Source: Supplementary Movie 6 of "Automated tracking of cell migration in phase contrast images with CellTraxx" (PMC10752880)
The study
The authors present CellTraxx, a program that finds and follows unlabelled cells in phase contrast time-lapse series, and test it on several cell lines and types of migration assay.

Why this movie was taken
It is one of a set in which cell lines of different shape and speed are given to the program. These are untreated human retinal pigment epithelial cells (RPE1), described by the authors as elongated and thin, seeded sparsely in a 96-well plate for random migration. Single panel, phase contrast, 10X objective, Incucyte S3 microscope, one image every 10 min for 10 h. There is no fluorescent marker: all colour is drawn by the software. A coloured dot marks a cell that belongs to a valid track (one meeting a set minimum length), placed at the centre the program calculates from the dark nuclear region; the line behind it is the path so far. Colours only tell tracks apart. The thin rectangle near the border is probably the edge of the analysed area (not stated). Scale bar 100 µm.

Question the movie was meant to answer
Can the program recognise and follow cells of this shape, and how do they move over time?

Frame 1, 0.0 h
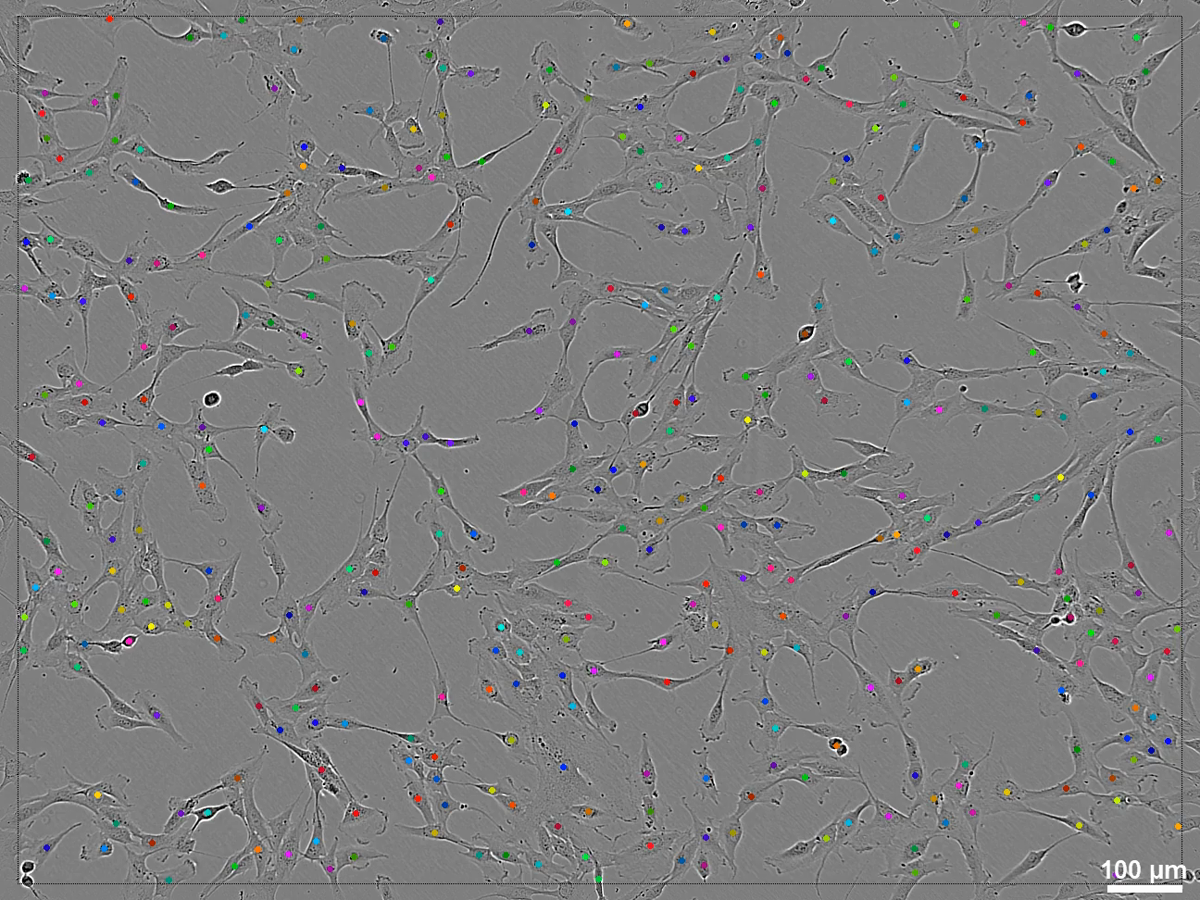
These RPE1 cells are non-cancerous human retinal epithelial cells that, without a closed sheet to hold them, crawl individually on the plastic. In crawling cells like these, branched actin pushes a flat lamellipodium forward, integrin adhesions grip the substrate, and myosin II contraction pulls in the rear; direction drifts as rival protrusions compete and neighbours collide. The experiment adds no drug, wound or gradient, so it probes spontaneous motility, and whether dark nuclear regions can be followed in such thin cells.

The population is already attached, spread and polarised. Many cells are spindles with long thin processes, probably tails awaiting retraction, while others carry broad, ruffled edges that look like lamellipodia. Cells touch in loose chains and patches around open substrate, so contacts will probably shape their paths as much as free wandering. One unusually broad, granular cell area may be a large, possibly polyploid cell, or overlapping neighbours.

A few cells have rounded up and become highly refractile. One has a dark bar across it, perhaps a metaphase plate, and a tight round pair may be finishing division, though dying cells can look similar. Most nuclei are marked but some cells are not, and no paths exist yet, so speed and persistence remain unknown.

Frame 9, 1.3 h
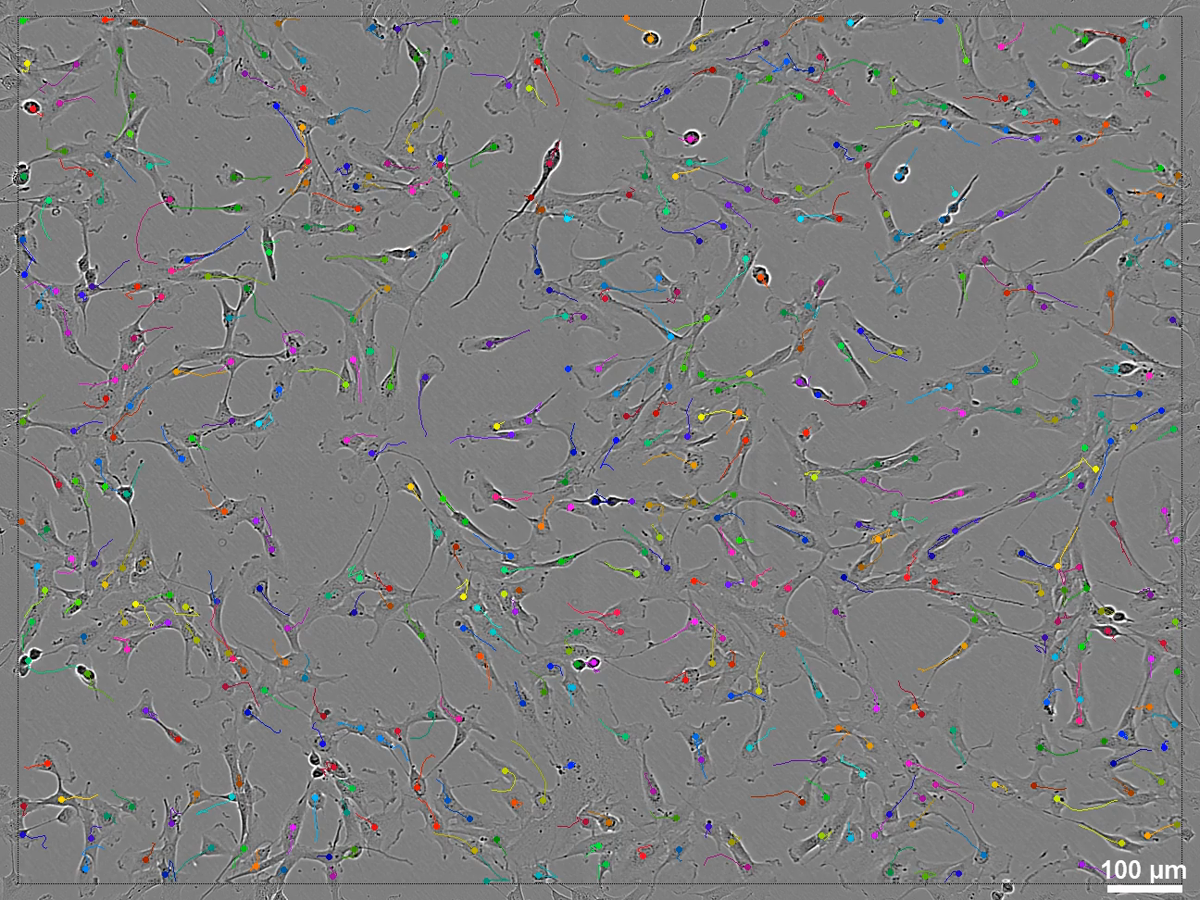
The RPE1 cells are crawling in no shared direction, as expected without a gradient. Paths already range from short, hooked or doubled-back to nearly straight. The farthest-moving nuclei end about 90 µm from where they began, so they average just over 1 µm/min, while a typical nucleus travels at about half that speed. Straight runs probably reflect one stable lamellipodium, and bends a rival protrusion or contact. Neighbouring cells still touch, but many nuclei slide past each other or part, so adhesion between them looks weak.

The population is also cycling: the barred cell and several other rounded ones split into tight pairs within one or two images. That supports mitosis over death for these cells, and the earlier tight pair flattened again. One central cell rounds, cleaves by 0.8 h, and its daughters are flattening by 1.2 h, probably as cortical tension relaxes and integrin adhesions rebuild. Rounding interrupts crawling, and cleavage turns one track into two cells. The long-tailed spindle has drawn its body into a compact refractile mass while keeping its tail, perhaps entering mitosis.

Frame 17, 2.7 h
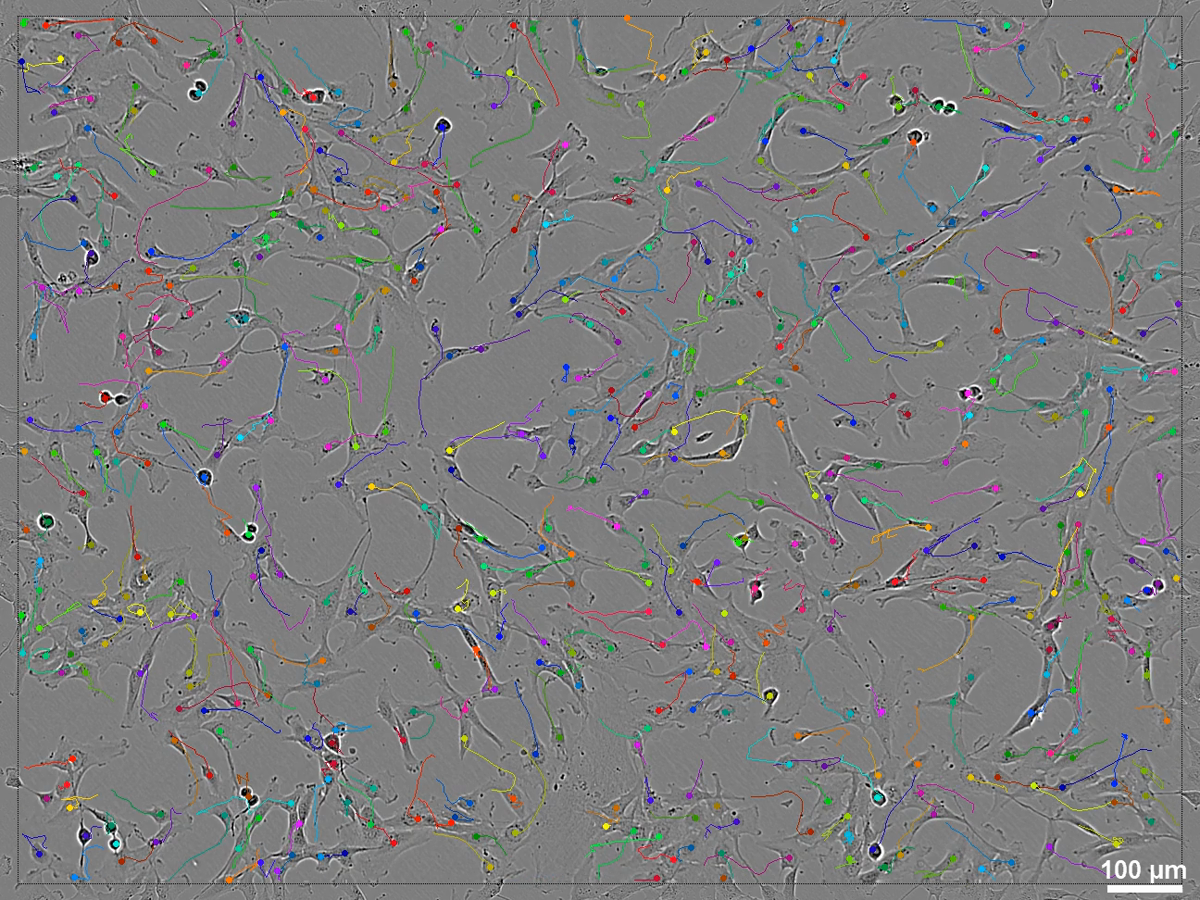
The RPE1 cells keep exploring while a steady share of them, about twenty of several hundred at 2.7 h, are rounded or in tight pairs, as expected of an unsynchronised, cycling population. The long-tailed spindle was indeed entering mitosis: it is round by 1.5 h, a pair by 1.8 h and flattened by 2.2 h. Its tail thins into separate fragments rather than being fully drawn in, so some adhesions probably held while the body contracted. A central cell goes from spread to round to cleaved between 1.5 and 2.0 h, and is elongating again by 2.2 h, so division interrupts crawling for well under an hour.

The longest paths now reach roughly 150 µm, so the fastest cells have about kept their pace. Many of these paths curve gently, which suggests a front that steers without repolarising. Other nuclei, especially in crowded patches, make tight zigzags with little net travel, perhaps because contacts stall protrusion, although error in locating faint nuclei could add to this.

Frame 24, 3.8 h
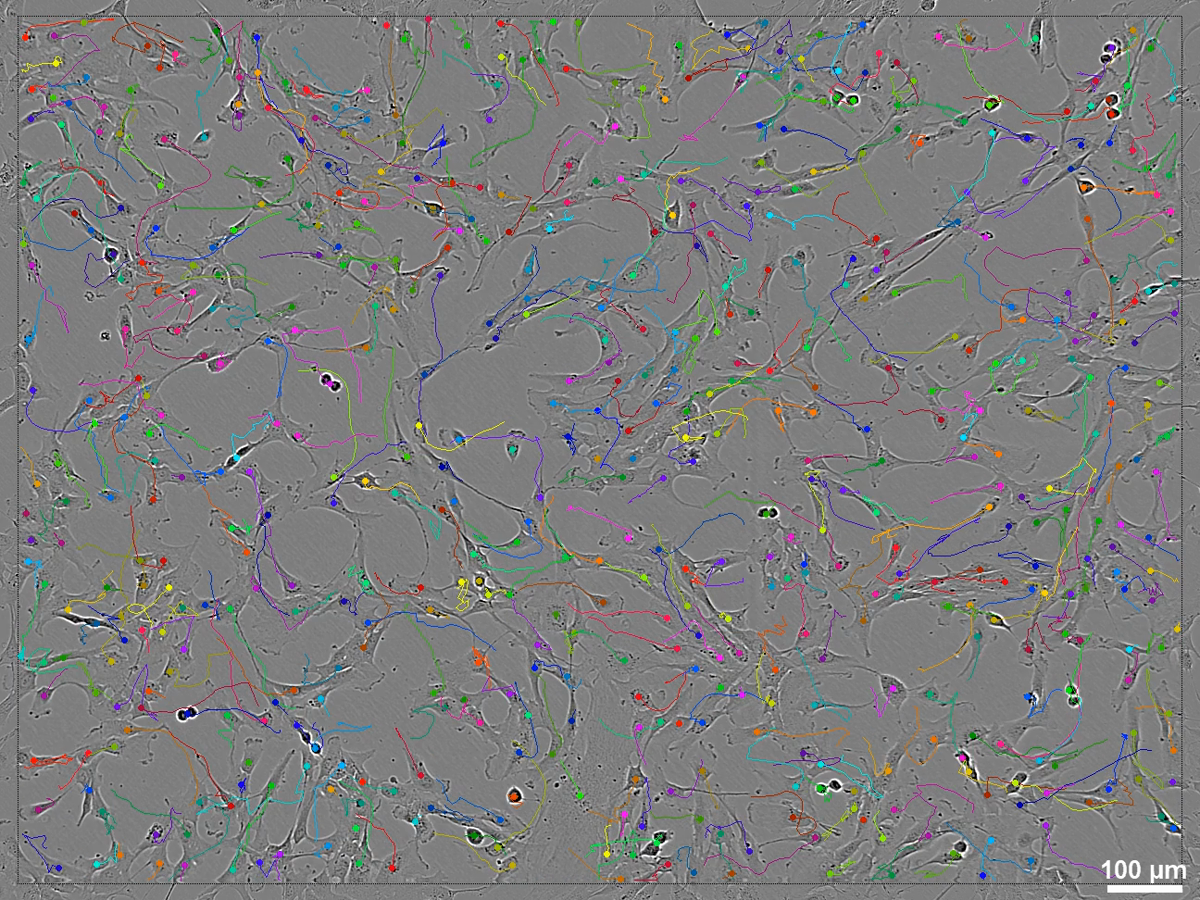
The RPE1 cells are still crawling and cycling at a similar rate: about twenty are rounded or in tight pairs, so nothing suggests a synchronised wave of division or a decline in health. Entry into mitosis is abrupt. A curved spindle at 2.7 h is shortening at 2.8 h, round at 3.0 h and a pair by 3.3 h, probably as its adhesions disassemble and cortical myosin tension rises. Another cell, oval at 3.3 h, has cleaved by 3.5 h, and its daughters are almost flat by 3.8 h, supporting the earlier estimate of a short pause in crawling. A tapered, refractile spindle may be entering mitosis next.

Paths keep lengthening without a common heading. Locally, though, elongated cells stay lined up in strands, and several paths along these strands run side by side. Neighbours probably guide one another by contact, though debris or deposited matrix could also steer them. Large cell-free spaces persist between the strands, so the cells have not closed into a sheet.

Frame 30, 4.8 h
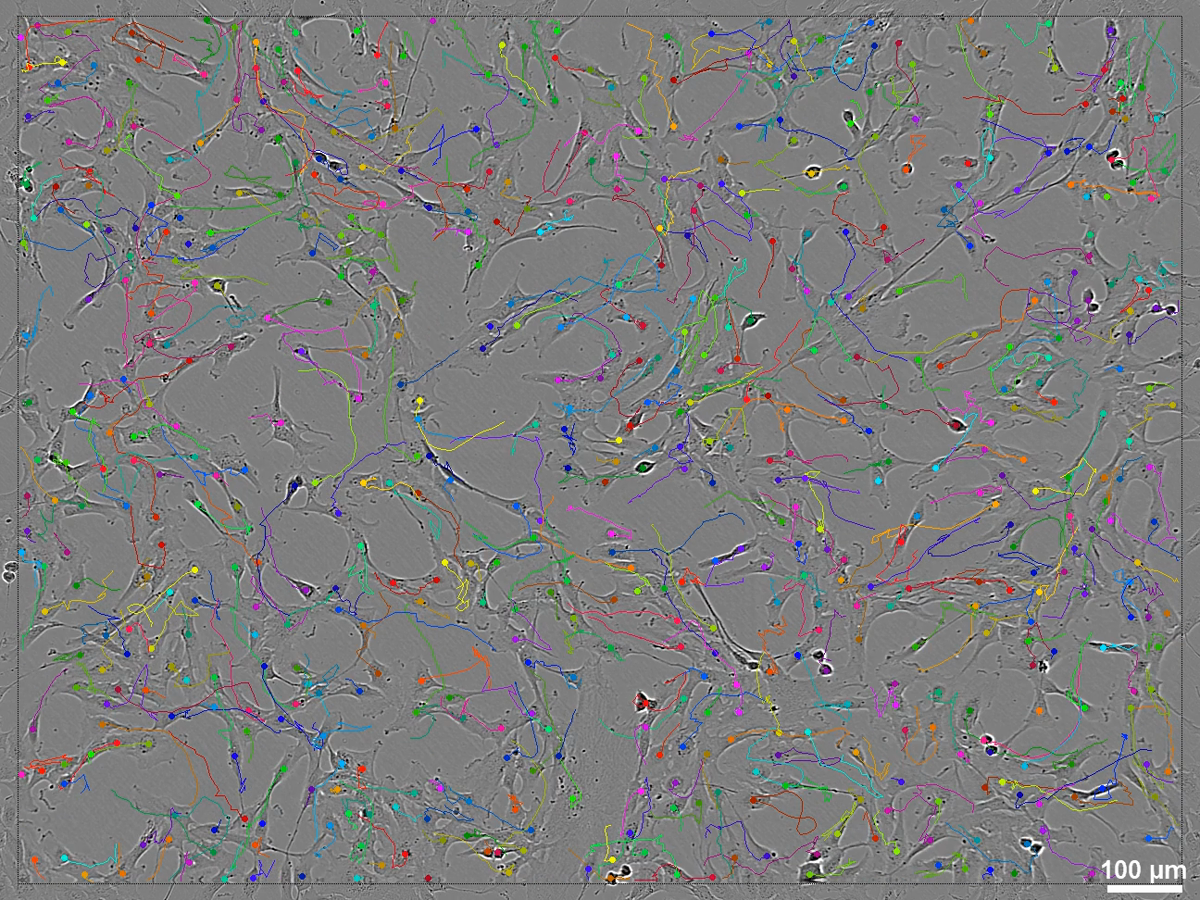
The RPE1 cells are still turning over through brief divisions while crawling resumes around them; between fifteen and twenty are rounded or paired, and they do so at different times, so the unsynchronised pattern holds. A tapered, refractile cell on the strand left of centre is probably the suspected mitotic entry: it is round by 4.0 h, a pair by 4.2 h and flattening by 4.3 h. A spindle near the right edge is round at 4.0 h, a pair at 4.3 h and no longer refractile by 4.5 h. Such speed suggests that the daughters rebuild adhesions almost as soon as cleavage ends, perhaps on contacts kept through mitosis, as in some other adherent cells.

One cell below the central gap divides differently: a single sphere at 4.5 h, it is a cluster of three lobes at 4.7 h. It may be cleaving three ways, from a spindle with an extra pole, or blebbing.

Between divisions, motility remains uneven. Paths still lack a common heading, and spindles along strands keep their alignment. In the large gap at left, a star-shaped cell extends processes several ways while its nucleus seems nearly stationary, consistent with competing protrusions cancelling out. The gaps remain open but are narrowing, from about a third of the field at the start to about a quarter, so division and spreading are slowly covering the plastic.

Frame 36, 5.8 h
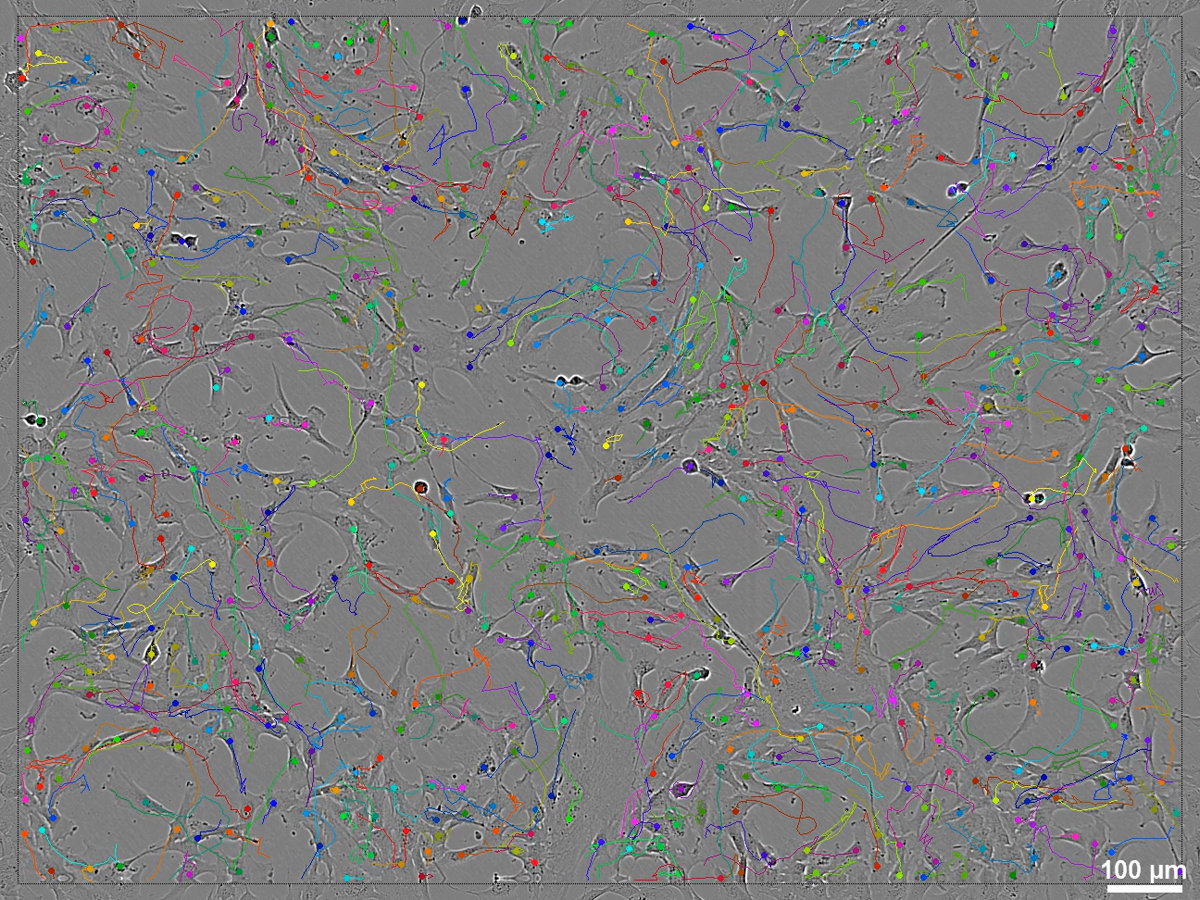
The RPE1 cells keep dividing one at a time, without stopping the migration around them: about fifteen are rounded or paired at 5.8 h, mostly different cells from those at 4.8 h. At the edge of the central gap, a tapered cell at 5.0 h is round by 5.2 h, a pair by 5.3 h and losing its refractility by 5.7 h. In a lower-right gap, a still-angular, contracting cell at 5.3 h is a pair by 5.5 h and spread by 5.7 h, so the whole shape change can take about half an hour. Daughters probably use the same actin and integrin machinery to respread and to start crawling.

Lower down, the three-lobed cell respreads instead of dying: it puts out ruffled edges by 5.0–5.2 h, and granular, flattened bodies have drawn apart by 5.5–5.8 h. At least two daughters are visible and perhaps three, so a three-way (tripolar) cleavage is more likely than blebbing death, though without a chromosome marker it is not proven.

The star-shaped cell has started to move. Its marked nucleus has shifted about 30 µm toward the middle of the gap, and a long process still points back the other way, as if one front has won and the rest has become a tail. Other paths lengthen along the strands. The gaps keep narrowing but remain large, so cells probably still favour contact-lined routes over filling open substrate.

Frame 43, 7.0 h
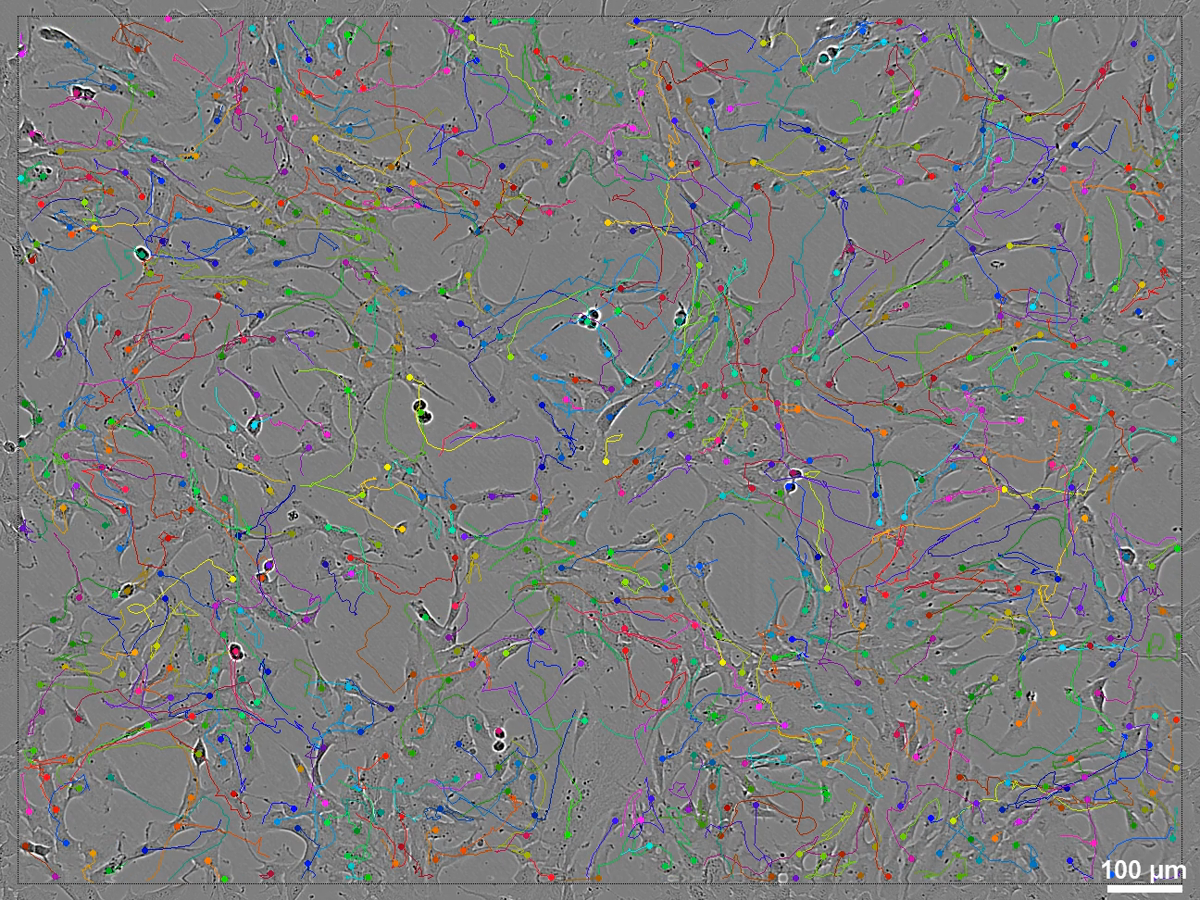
The RPE1 cells go on pairing unsynchronised division with crawling: about fifteen are rounded or paired at 7.0 h, and most of those from 5.8 h have respread. That is fewer than the twenty or so seen near 3–4 h, although there are now more cells. Beside the gap left of centre, a tapered spindle at 6.7 h is compact and refractile at 6.8 h and a pair by 7.0 h. A nearby cell that is round at 6.3 h is a pair at 6.5 h and has flattened by 6.7 h. Several of these cells round up at gap edges or in open substrate, so close packing is not needed for division here.

In the upper central gap, a refractile oval at 6.7 h is round at 6.8 h, then has three lobes at 7.0 h, the second cell to do so. It may be dividing three ways, as cells can when they enter mitosis with extra centrosomes. Work on other cells links such multipolar division to tetraploidy, especially when p53 is defective (PMC3208627). An ordinary pair with a large bleb would look similar.

Paths still lengthen along the strands with no common heading. Gaps persist but cover less of the field, probably because cells and daughters keep moving and shifting their edges into them rather than forming stable junctions.

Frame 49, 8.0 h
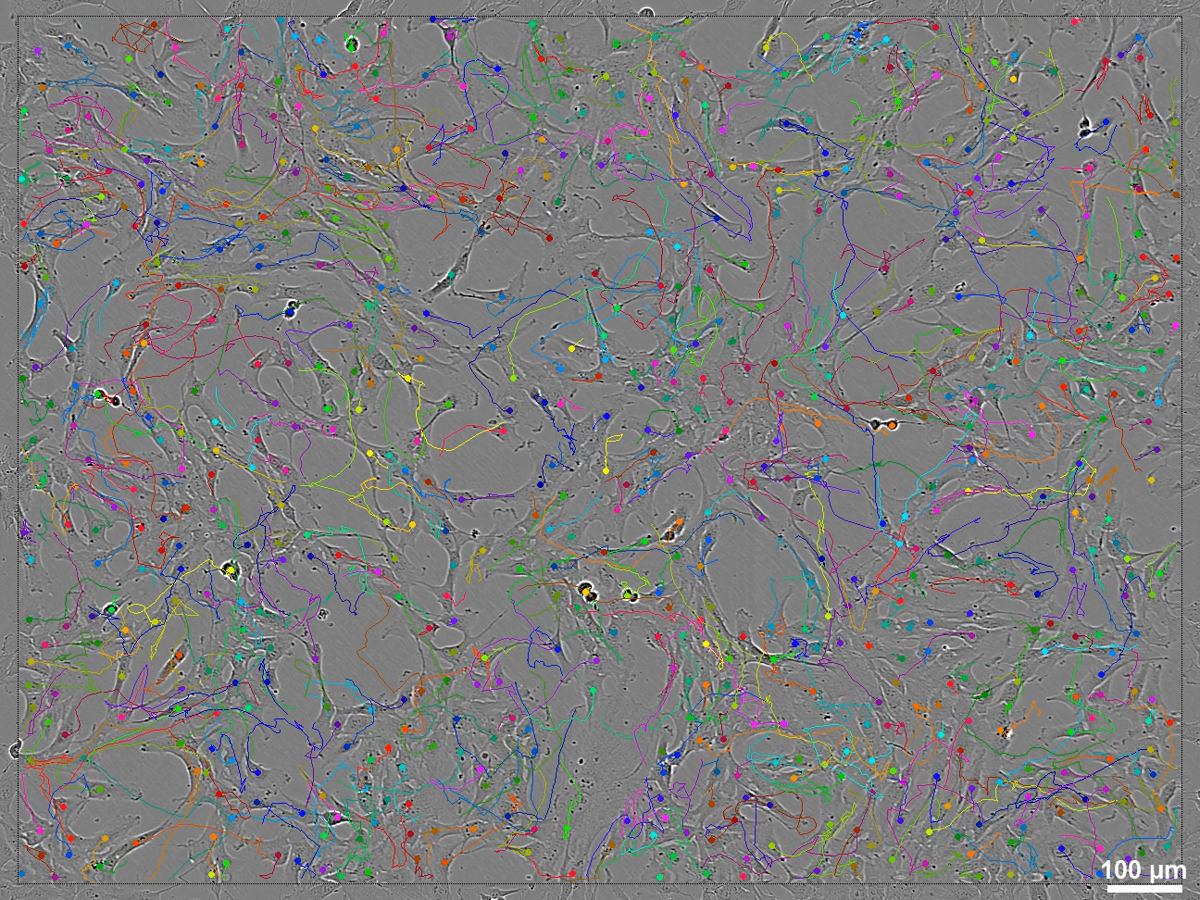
The RPE1 cells continue to divide singly while their neighbours crawl, with about a dozen rounded or paired at 8.0 h. The count keeps drifting down in a growing population, so a smaller share of cells is dividing. In the right half, a spindle lying along a strand is tapered at 7.7 h, contracted at 7.8 h and a stretched pair by 8.0 h. Its daughters lie along the mother's long axis. Retraction fibres, which in other adherent cells guide the spindle and the respreading of daughters into the mother's footprint (PMC7614879), probably preserved that axis through rounding, so division here would extend the strand. Below the right-hand gap, a compact cell at 7.5 h is a pair at 7.7 h and nearly flat by 8.0 h.

The three-lobed cell has three distinct lobes pulling apart at 7.2 h, and by 7.3–7.5 h it has respread in several directions, leaving an upper spindle, a fan to one side and probably a third body below. That favours a three-way cleavage over a pair with a bleb, though the daughters overlap neighbours and their nuclei cannot be checked.

Paths show no common heading, and the remaining gaps are smaller. At lower right, an irregular refractile body stays compact while shifting roughly 50 µm, perhaps dead-cell debris carried by a crawling cell.

